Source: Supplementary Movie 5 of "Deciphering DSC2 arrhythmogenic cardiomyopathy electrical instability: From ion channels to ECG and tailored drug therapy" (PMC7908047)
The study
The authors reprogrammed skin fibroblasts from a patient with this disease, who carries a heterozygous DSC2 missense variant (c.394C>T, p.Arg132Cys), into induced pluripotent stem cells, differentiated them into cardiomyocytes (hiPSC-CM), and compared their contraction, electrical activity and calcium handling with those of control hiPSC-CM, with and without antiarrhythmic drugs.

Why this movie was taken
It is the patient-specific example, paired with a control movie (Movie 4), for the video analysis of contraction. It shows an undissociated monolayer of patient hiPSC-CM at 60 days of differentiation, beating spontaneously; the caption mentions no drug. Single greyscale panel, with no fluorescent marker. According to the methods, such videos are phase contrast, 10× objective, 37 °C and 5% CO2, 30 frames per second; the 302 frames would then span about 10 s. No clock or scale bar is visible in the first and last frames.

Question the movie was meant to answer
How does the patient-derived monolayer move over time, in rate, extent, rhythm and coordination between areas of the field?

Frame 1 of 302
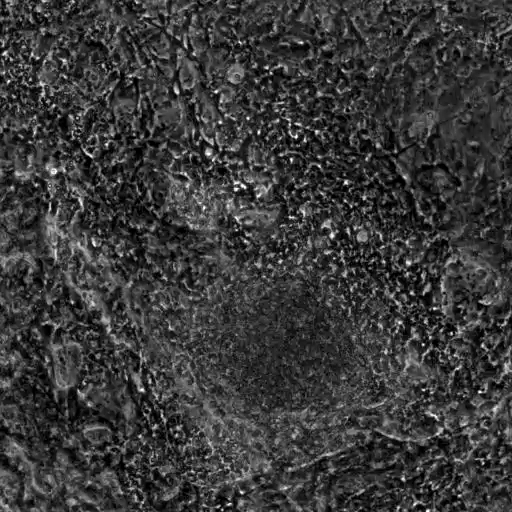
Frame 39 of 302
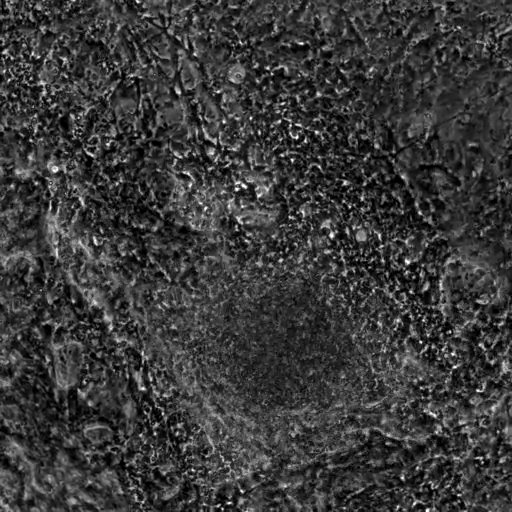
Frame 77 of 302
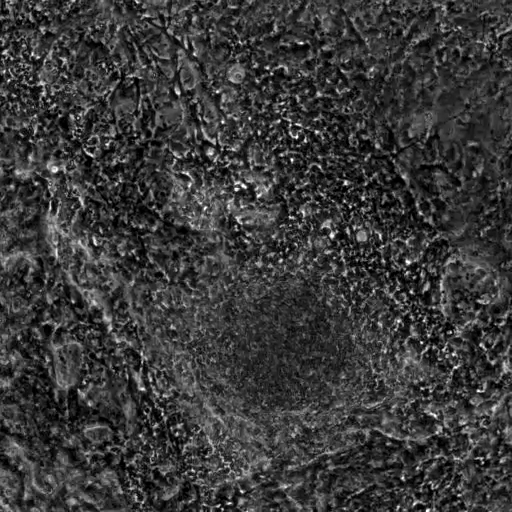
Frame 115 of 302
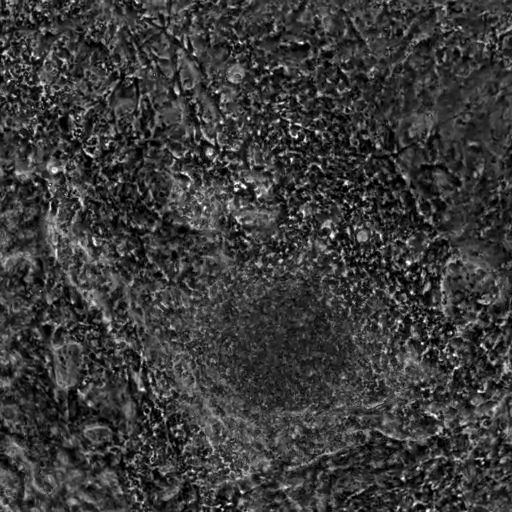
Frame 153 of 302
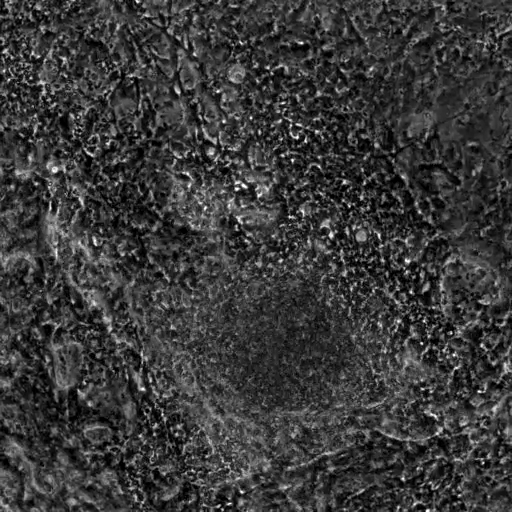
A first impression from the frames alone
A rest becomes more likely the longer a run has lasted, and no run exceeds seven beats. The noted run lengths are three of 1, four of 3, seven of 5 and three of 7. Read as pairs, a run stops at its first chance in 3 of 17 cases, at the second in 4 of 14, at the third in 7 of 10 and at the fourth in 3 of 3. A constant stopping chance of 17/44 would give about 6 to 7 single beats, whereas three occur, and would favour 1 over 5. The rest may therefore be prepared by the run, not random. Possible accumulating processes are sodium or calcium loading, increasing outward pump current, slow loss of sodium or calcium channel availability, or draining of the store that triggers extra beats. This is inference, and 17 runs is a small sample.

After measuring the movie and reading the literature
Heart-cell sheet pauses after odd, limited beat runs
In one recording, a sheet of a patient's heart cells beats in 17 runs of one, three, five or seven and then skips about one beat; longer runs are more likely to stop, but nothing in the motion shows what causes the stop.

The tests that would settle this finding cannot be run: there is no longer record, no second patient movie and no voltage or calcium signal. The pattern was also chosen from the record that tests it.

The sheet beats in groups. Motion tracking and automatic peak picking find 71 beats in 17 complete runs: three of 1, four of 3, seven of 5, three of 7, exactly the first reader's count. All 17 are odd, so a run reads as a first beat plus pairs.

Stopping becomes likelier: 3/17, 4/14, 7/10, 3/3. Shuffling the same decisions gives so steep a rise in 0.15% of cases. Without pairs the lengths are still too uniform (p=0.005). The first eight runs support this (p=0.007); the last nine do not reach significance (p=0.07). I confirm the observation for this recording only.

Build-up during the run is not shown. If loading stopped the run, longer runs might bring longer pauses. Sixteen pauses measure 6.33 ± 0.24 frames, with a slope on run length of -0.02 frames per beat (-0.09 to 0.05). Beat height does not drift; an added drift of +2% or -1% per beat would have been detected. The method does see history: the first beat is largest in 14 of 14 multi-beat runs. A build-up that leaves contraction unchanged remains possible.

The pause is shorter than two in-run intervals (7.12 frames), and the field is still mid-pause. This resembles one omitted beat and a reset pacemaker. Omission of even beats only suggests intermittent bigeminy or two-level alternating block, a known kind of grouped rhythm. Against it, odd and even beats look alike (p=0.50), although even beats 10% smaller would have been missed.

The control movie has 48 onsets and no pause, but one field of each kind says nothing about DSC2. The source paper counts rhythm changes as aberrant events, and Supplementary Figure 3 shows action potentials in groups ended by a failed depolarisation. One group has four, so odd numbers are not general to these cells. Its other contraction plots are summaries. The 1998 paper on bursting monolayers could not be opened.

At 30 fps the in-run rate would be about 505 beats/min, above all plotted rates, so I give intervals in frames.

Conclusion: a regularity in one recording, of a known kind, without run statistics in the source paper; the cause cannot be told from motion.

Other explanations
1. Constant stopping chance, pattern by luck. Against: p=0.0015. For: post hoc choice, 17 runs, last nine only p=0.07. About 20%.
2. Ionic loading or pump current that ends the run. For: rising stop chance. Against: constant pause, no drift. Needs voltage and calcium; untested. About 20%.
3. Classic Wenckebach with a constant hidden pacemaker. For: pause shorter than two intervals. Against: no progressive interval change, poorer fit of a strict clock, and odd-only runs need a second, alternating level. About 15%.
4. Bursting re-entry restarted by a pacemaker. For: fixed restart delay. Against: does not itself give odd numbers; rotation cannot be read from mechanically coupled motion. Untested. About 10%.
5. Artefact of missed beats or dropped frames. Against: pause scatter 0.24 frames, no duplicates, still field mid-pause, start-to-start times that step by about 7 frames. About 3%.
The time base is doubtful: at 30 fps the in-run rate would be about 505 beats/min, above every point in Fig 3B and S10A. The movie is probably accelerated or thinned (inference), so intervals are given in frames. The likelihoods overlap and do not sum to 100.

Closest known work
Nearest: PMC7908047 (source, opened, Fig S3): patient-cell action potentials in groups ended by a failed depolarisation and missed beat. Same: grouped beats with omissions. Left as new: in this one sheet, only odd run lengths (17 of 17), rising stop chance, fixed pause. Differs: S3 includes a group of four.
PMC8802108 (passages opened): stem-cell cardiomyocyte clusters with tachycardia-like episodes and pauses under aminophylline, with calcium depletion proposed; drug-induced, no odd-number rule reported in the passages read.
PMC6393571 (opened): alternating Wenckebach periods in an ECG, two-level block; progressive delay, not seen here.
PMC12905712 (abstract only): sinoatrial Wenckebach group beating with a noncompensatory pause; progressive shortening, not seen here.
PMC12900431 (passages opened): stem-cell phase resetting and parasystole, a possible model; no such run rule in the passages read.
PMC4452796 (passages opened): rat monolayers with pauses between bursts of faster beats; no run counts in those passages. It cites Bub et al. 1998 on bursting calcium rotors (PMC21500), which could not be opened; its burst statistics may overlap and were not compared.

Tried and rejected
Raw frame difference and intensity components: distorted by the 25-frame intensity sawtooth, probably compression, and saturating at rest; replaced by optical flow. Full-resolution flow printed no result. Single-beat template timing gave alternating intervals whose sign flips between runs; the period is close to 3.5 frames, so this is probably sampling and is not used as alternans. A region beating at half rate or during the pause: none beyond shuffled parity. Apparent delays at the top of the field lie in small-amplitude areas of direction reversal and were not read as conduction. Longer pause after longer runs: none. Two-beat model: total misfit 16.8 against 17.1 for one-beat, with 18 more parameters.

